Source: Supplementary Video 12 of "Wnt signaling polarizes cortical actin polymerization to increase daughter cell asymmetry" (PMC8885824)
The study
The authors film Q neuroblasts dividing in living, anaesthetised C. elegans L1 larvae. They study the Q.p division, previously known to give a large anterior and a small posterior daughter, and test what cortical actin and Wnt signalling do in it.

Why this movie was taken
It is a perturbation experiment. The worm carries a transgene, driven in Q cells, for the VCA domain of the WAVE protein WVE-1 (which activates the Arp2/3 actin nucleator), fused to GFP and to a PH domain meant to target it to the plasma membrane. The cell filmed is QR.p (right side of the animal). Green: the PH::GFP::VCA fusion itself, not actin. Magenta: most likely mCherry-tagged plasma membrane and histone (chromosomes), as in the paper's related figures; this movie's caption does not name it. Single panel, spinning-disk confocal, one frame every 30 s, clock from 0.0 to 11.5 min. No scale bar visible; the anterior side is not labelled.

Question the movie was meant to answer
Where is the fusion protein in the cell over time, and how do the shape and relative size of the two sides of the cell change as it divides?

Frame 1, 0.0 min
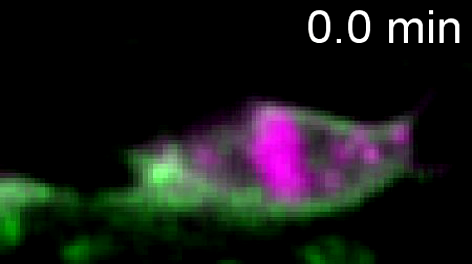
The cell is QR.p, a Q-lineage neuroblast about to split into two unequal daughters. Normally the larger anterior daughter, QR.pa, goes on to make neurons, while the small posterior one, QR.pp, dies by apoptosis. Size is set by where the cleavage furrow cuts, which depends on spindle position and on how the actin-rich cortex pushes, resists or contracts on each side. The VCA domain binds actin monomers and Arp2/3 and triggers branched filament growth, so tethering it to the membrane through the PH domain should add actin wherever it gathers. The experiment asks whether that extra nucleation changes the shape and size of the two sides.

QR.p is now in metaphase: its condensed chromosomes, probably marked by histone, form one compact plate across the cell's long axis, so division will separate the two tapered ends. The plate lies near mid-length, with no clear size bias yet. The VCA fusion outlines much of the cell edge, as expected for a membrane-targeted protein, but unevenly, with a bright patch near one end. That patch could be local enrichment or overlapping signal from adjacent tissue, which also glows beneath the cell. Which end is anterior is not marked, and actin itself is not seen.

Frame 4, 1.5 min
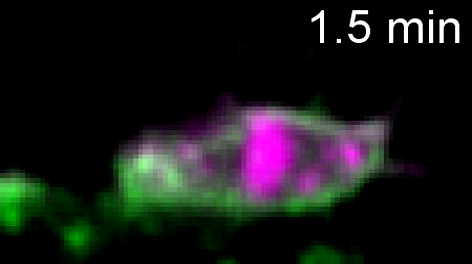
QR.p stays in metaphase for these 1.5 min: its chromosomes remain in one plate, with no anaphase separation and no furrow. The plate, slightly tilted at first, now stands more squarely across the long axis, probably because spindle microtubules are still adjusting chromosome alignment. It remains near mid-length, so the spindle shows no clear shift toward either future daughter.

The cell ends change more than the middle. One end draws in slightly and keeps thin membrane threads beyond it, probably retraction fibres left at old attachments. Inside that end, several faint membrane/histone-marker spots give way by 1.0 min to one compact bright spot between plate and tip, as if small endosomes had clustered, though one may simply have come into focus.

The opposite, fusion-rich end becomes blunter and fuller. Its patch stays bright to 1.0 min, then dims and spreads into a broader zone overlapping the membrane marker. It travels with the cell, which makes local enrichment in QR.p more likely than neighbouring tissue alone, though folded membrane could also concentrate signal. Extra branched actin might be widening that end, but mitotic rounding would look similar. The short spikes along the edge come and go, so they are not a sustained protrusion.

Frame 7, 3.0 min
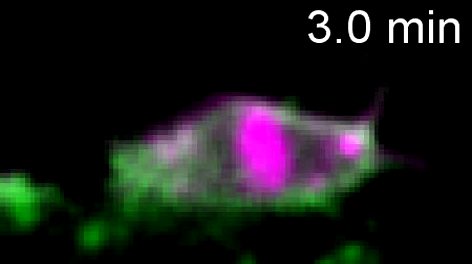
QR.p is still held in metaphase at 3.0 min. Its chromosomes remain in a single plate that has only rocked slightly the other way, probably as spindle microtubules pull unevenly and chromosome attachments are still being completed. There is no anaphase separation or furrow, and the plate keeps roughly its place between the two ends, so no size bias has been set yet.

The VCA fusion is redistributing: its brightest patch at the blunt end fades and spreads into a diffuse zone, while it still lines the cortex elsewhere. That end gains no clear length, so the earlier widening has not become sustained growth, and mitotic rounding or folded membrane remains as plausible as an Arp2/3-driven push.

At the opposite end, a compact spot of the membrane/histone marker persists and ends up against the tip cortex. It is probably a vesicle or endosome, though a stray chromatin fragment is possible. The thin threads remain beyond that tip, fitting lasting attachments.

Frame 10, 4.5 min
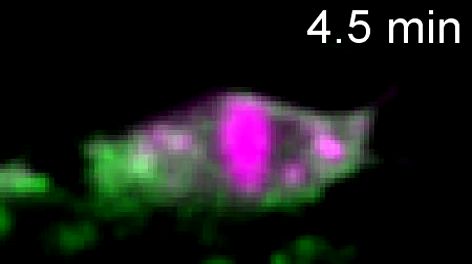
QR.p remains in metaphase at 4.5 min, so the spindle has not yet begun to separate the chromatids. The plate rocks both ways and returns nearly upright, with no furrow. It shifts together with neighbouring tissue, probably through worm drift rather than spindle displacement. It lies closer to the thread-bearing tip than to the far edge of the fusion-rich end, but that bias counts only if the outer lobe belongs to QR.p.

That lobe keeps its length until 3.5 min, then reaches roughly 5% farther from the plate over the last minute, while its VCA-fusion patches brighten and fade. Branched actin could be pushing it out, but the gain is small and too recent to call sustained growth, and its weak membrane-marker signal leaves adjacent tissue possible.

The compact spot holds its distance from the plate while a gap opens between it and the tip cortex. Similar spots on both sides of the plate favour endosomes, perhaps gathered near the spindle poles, over stray chromatin.

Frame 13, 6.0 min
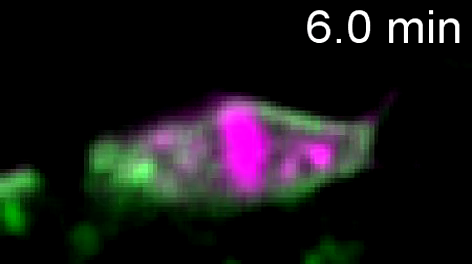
QR.p is still in metaphase at 6.0 min, so the chromatids remain joined, probably because the spindle checkpoint has not yet released anaphase. Its chromosomes form one plate, now tilted again and looking slightly narrower. That could be tighter alignment or just a changed viewing angle. No furrow has formed.

The clearest movement is internal: the compact spot near the thread-bearing tip stays put until 5.0 min, steps toward the plate by 5.5 min, then holds there. The plate-to-tip distance barely changes, so the spot itself moved inward. It probably is an endosome carried along spindle or astral microtubules, and a faint link to its smaller neighbour fits membrane compartments, though stray chromatin is not excluded.

The VCA fusion still lines the cortex on both sides of the plate, and its bright patch persists in the opposite lobe. That lobe gains no lasting length, so this interval gives no support for an actin-driven expansion. One thread at the tip persists while the fainter one fades.

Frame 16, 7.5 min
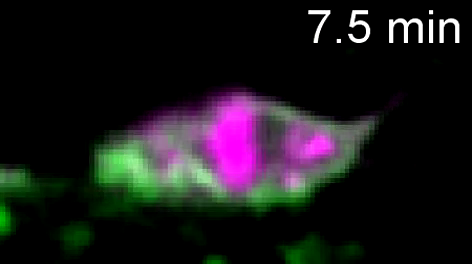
QR.p still has not entered anaphase at 7.5 min: its chromosomes remain in one plate, which swings from tilted to nearly upright. The plate grows slightly broader along the division axis by 7.0 min and stays so, but no gap opens between sister chromatids and no furrow forms.

The fusion-rich lobe changes most. It sharpens and lengthens to 7.0 min, then pulls back by about one-sixth of its plate-to-edge distance within 30 s, becoming blunt. A push that builds slowly and collapses quickly fits a weakly held protrusion, though a change in focus could exaggerate it; either way, VCA-driven growth is not maintained here.

The blunt cortex of the thread-bearing end is drawn into a taper along the persistent thread, and the VCA fusion reaches into the thread's base. Tension on an old attachment could pull membrane out this way; local branched actin could also push it, but actin is not visible.

A patch carrying both fusion and membrane marker appears between the lobe and the plate by 7.0 min and becomes a streak beside the plate. Another double-labelled spot lies near the cortex on the thread-bearing side. These are probably membrane folds or endosomes, so not all the fusion stays in a smooth cortical layer.

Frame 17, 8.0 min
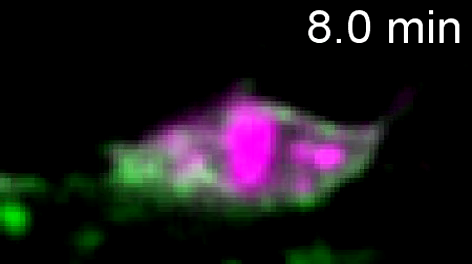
QR.p has probably reached the end of metaphase, but it has not visibly separated its chromatids. Its chromosome plate becomes broader along the division axis and slightly shorter across it. This continues a slow broadening since 6.0 min and makes the plate the broadest so far. Sister chromatids just starting to part could look like this, but so could a plate rotating in depth, since its width has risen and fallen earlier in metaphase. There is still no gap and no furrow. Most of the plate's shift matches the drift of neighbouring tissue, so it does not show the spindle moving toward one future daughter.

The VCA fusion still lines the cortex on both sides. In the fusion-rich lobe its bright patch dims, and the double-labelled streak gathers into a rounder patch farther from the plate, more like mobile endosomes or changing membrane folds than fixed cortex. The lobe does not regain the length it lost by 7.5 min. At the opposite end, the compact spot and its neighbour now form a nearly continuous bar, consistent with clustered endosomes, and the tip still tapers toward its thread.

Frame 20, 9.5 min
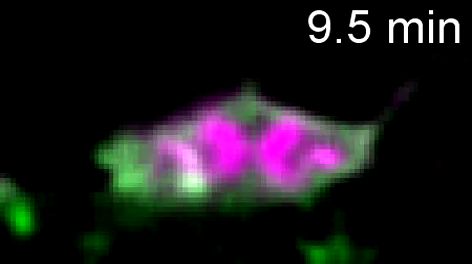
QR.p has entered anaphase: the chromosome plate is still single at 8.5 min, splits from one edge by 9.0, and forms two masses by 9.5. This fits separase cutting cohesin, followed by spindle forces pulling the sisters apart. The broadening at 8.0 was therefore not yet separation. A faint link remains between the masses, either lagging chromatin or blur. They part almost evenly around the old plate position, so the spindle shows no marked shift. The mass nearer the thread-bearing tip curves around the compact spot, supporting endosomes gathered near a spindle pole.

The VCA fusion now fills a wedge at one side of the equator, below a persistent spike. This may be early furrow membrane or signal exposed as chromatin leaves; the outline has not pinched in.

The double-labelled patch brightens and lengthens into an arc before the fusion-rich lobe. It could be folded membrane, or QR.p's true end cortex, which would put the lobe outside the cell. Relative daughter size remains unresolved.

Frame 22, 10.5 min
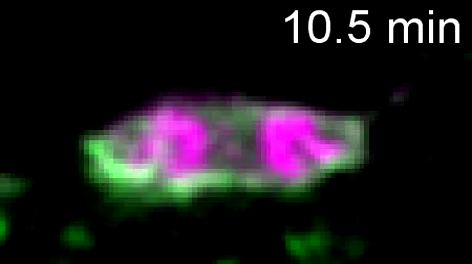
QR.p moves through anaphase as the spindle drives the chromatid sets apart, roughly doubling their spacing in 1 min. The interzone clears, leaving only faint signal, so a persistent chromatin bridge is unlikely. Both sets curve around their poles, as expected for holocentric *C. elegans* chromosomes pulled along their length. Allowing for drift, the two sets travel about equally far from the equator, while overall cell length barely changes; the sets therefore mostly move into existing space, and the spindle shows no pull toward one future daughter.

The VCA fusion reorganises on one side. The double-labelled arc gives way by 10.5 min to bright bands along the lobe edge and the cortex near the equator. This favours the lobe belonging to QR.p and weakens my suggestion that the arc was its end cortex. Local actin assembly could follow, but actin is unseen and the lobe does not clearly grow.

The equatorial spike is lost by 10.0 min and no furrow appears, so the wedge was probably not ingressing membrane. The two sides still cover nearly equal areas about the midpoint between the sets.

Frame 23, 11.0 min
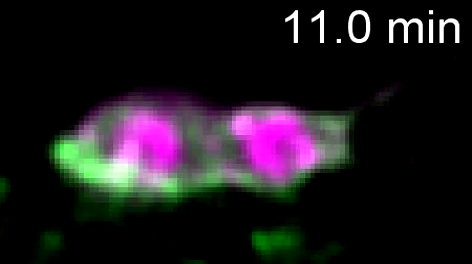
QR.p is probably starting cytokinesis. A shallow waist appears between the chromatid sets, where active RhoA, recruited by the spindle midzone, would be expected to drive an actomyosin ring. The sets move apart more slowly than in the previous minute. Relative to the drifting tissue, the thread-side set and its tip move outward while the fusion-rich end stays nearly in place, so the cell now lengthens slightly.

The fusion-rich side rounds into a broader dome and looks longer and deeper than its sister side, the first hint of unequal daughters, though the waist is too shallow to fix the final sizes. The VCA fusion stays strongest along the lobe's lower edge, while the band near the equator dims. The opposite surface bulges with little fusion, so cytoplasm squeezed by contraction explains the bulge at least as well as a local Arp2/3 push.

A membrane/histone-marker spot now sits beside the waist, next to the thread-side set; it could be folded furrow membrane or trailing chromatin.

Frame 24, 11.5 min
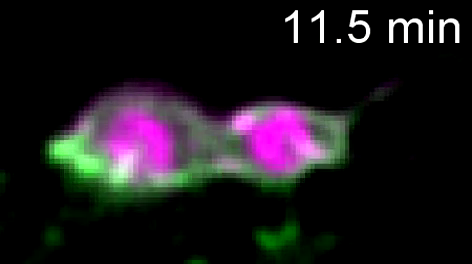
QR.p is now clearly in cytokinesis: the shallow waist becomes a constriction that cuts in from both sides, as expected for a contracting actomyosin ring, although the ring itself is unlabelled. Membrane-marker signal persists at the waist, probably as furrow membrane, but the neck is still open when the movie ends, at about half the depth of the larger side, so the daughters have not separated.

The fusion-side chromatid set moves farther toward its pole and that end reaches slightly outward, while the thread-side set and tip stay nearly still. The fusion-rich side covers about 1.4 times its sister's area, no more than 30 s ago, so the inequality is mild and is not growing. In two of the study's QR.p movies carrying only marker transgenes, the larger side covers about 2.6–3.7 times its sister's area once the neck is this narrow or narrower. This division is therefore much more even than usual, as expected if membrane-bound VCA lets both sides expand, although one cell cannot prove that cause.

The dome rises on the surface with little VCA fusion, while the fusion band opposite breaks into an end patch and a double-labelled patch. A similar dome rises on the larger side of a marker-only QR.p, so the bulge itself need not come from VCA. Cytoplasm squeezed out by the furrow explains it better than a local push by the fusion.

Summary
QR.p divides by aligning chromosomes on a spindle, separating the chromatids, then pinching between them. Where the furrow cuts and how the cortex yields on each side together set daughter size. Membrane-bound VCA should add branched actin through Arp2/3, although actin is not visible here.

The cell stays in metaphase through 8.5 min, its chromosome plate rocking near mid-length. The fusion lines the cortex and concentrates in patches in one end lobe, which lengthens by 7.0 min and then abruptly pulls back. Chromatids begin parting by 9.0 min, form two masses by 9.5, and roughly double their spacing by 10.5, moving about equally each way within the existing cell length. The fusion then lies in bands along the lobe edge and near the equator. A waist appears at 11.0 min and deepens from both sides by 11.5, probably through an unlabelled actomyosin ring. The fusion-rich side rounds up and becomes moderately larger. The neck is still open at the end.

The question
The fusion lines both sides but is stronger in one, with patches that shift in metaphase (0.0–7.5 min), become bands (10.5) and break into patches (11.5). Some signal below the cell comes from other tissue, so enrichment is uncertain in amount.

The two sides stay nearly equal until the waist forms. At 11.0–11.5 min the fusion-rich side covers about 1.4–1.5 times its sister's area, without further gain, so the division looks only mildly unequal, with final sizes unset. In two QR.p movies from the study carrying only markers, the larger side covers about 2.6–3.7 times its sister's area when the neck is this narrow or narrower; in its *wve-1* knockout movie the ratio is near 1. The normal difference is thus strongly reduced here, fitting the authors' description of a symmetric division. In their labelled QR.p actin movie, QR.pa lies on the side where the fusion-rich half lies here; if orientation was kept, that half is anterior and the pattern is weakened, not reversed. One cell cannot prove that VCA is the cause.

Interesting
1. The larger side swells mainly where the fusion is weak, as the furrow closes (11.0–11.5 min). A similar dome rises in a marker-only QR.p, so it probably belongs to normal division; here the sister stays relatively large instead. Furrow pressure under softer cortex is one guess. Imaging actin and myosin, cutting the cortex by laser, and comparing VCA mutants unable to activate Arp2/3 would test it.

2. Compact membrane/histone-marker spots cluster on the thread side from 1.0 min, and the chromatid set later curves around them (9.5–11.5 min). They are probably endosomes near a spindle pole, possibly inherited unequally; I am moderately confident, since stray chromatin remains possible. Separate membrane and histone colours, with RAB-5 or RAB-11 and a centrosome marker, would decide.

3. A thread persists at one tip through division, while that tip tapers at 7.5 min and blunts again by 10.5. QR descendants migrate anteriorly (PMC11125515), so if this tip is posterior the thread is probably a trailing retraction fibre. It may carry tension that helps orient the spindle, which stays roughly along that axis. Persistence is clear, function speculative. Severing it by laser before anaphase would test this.

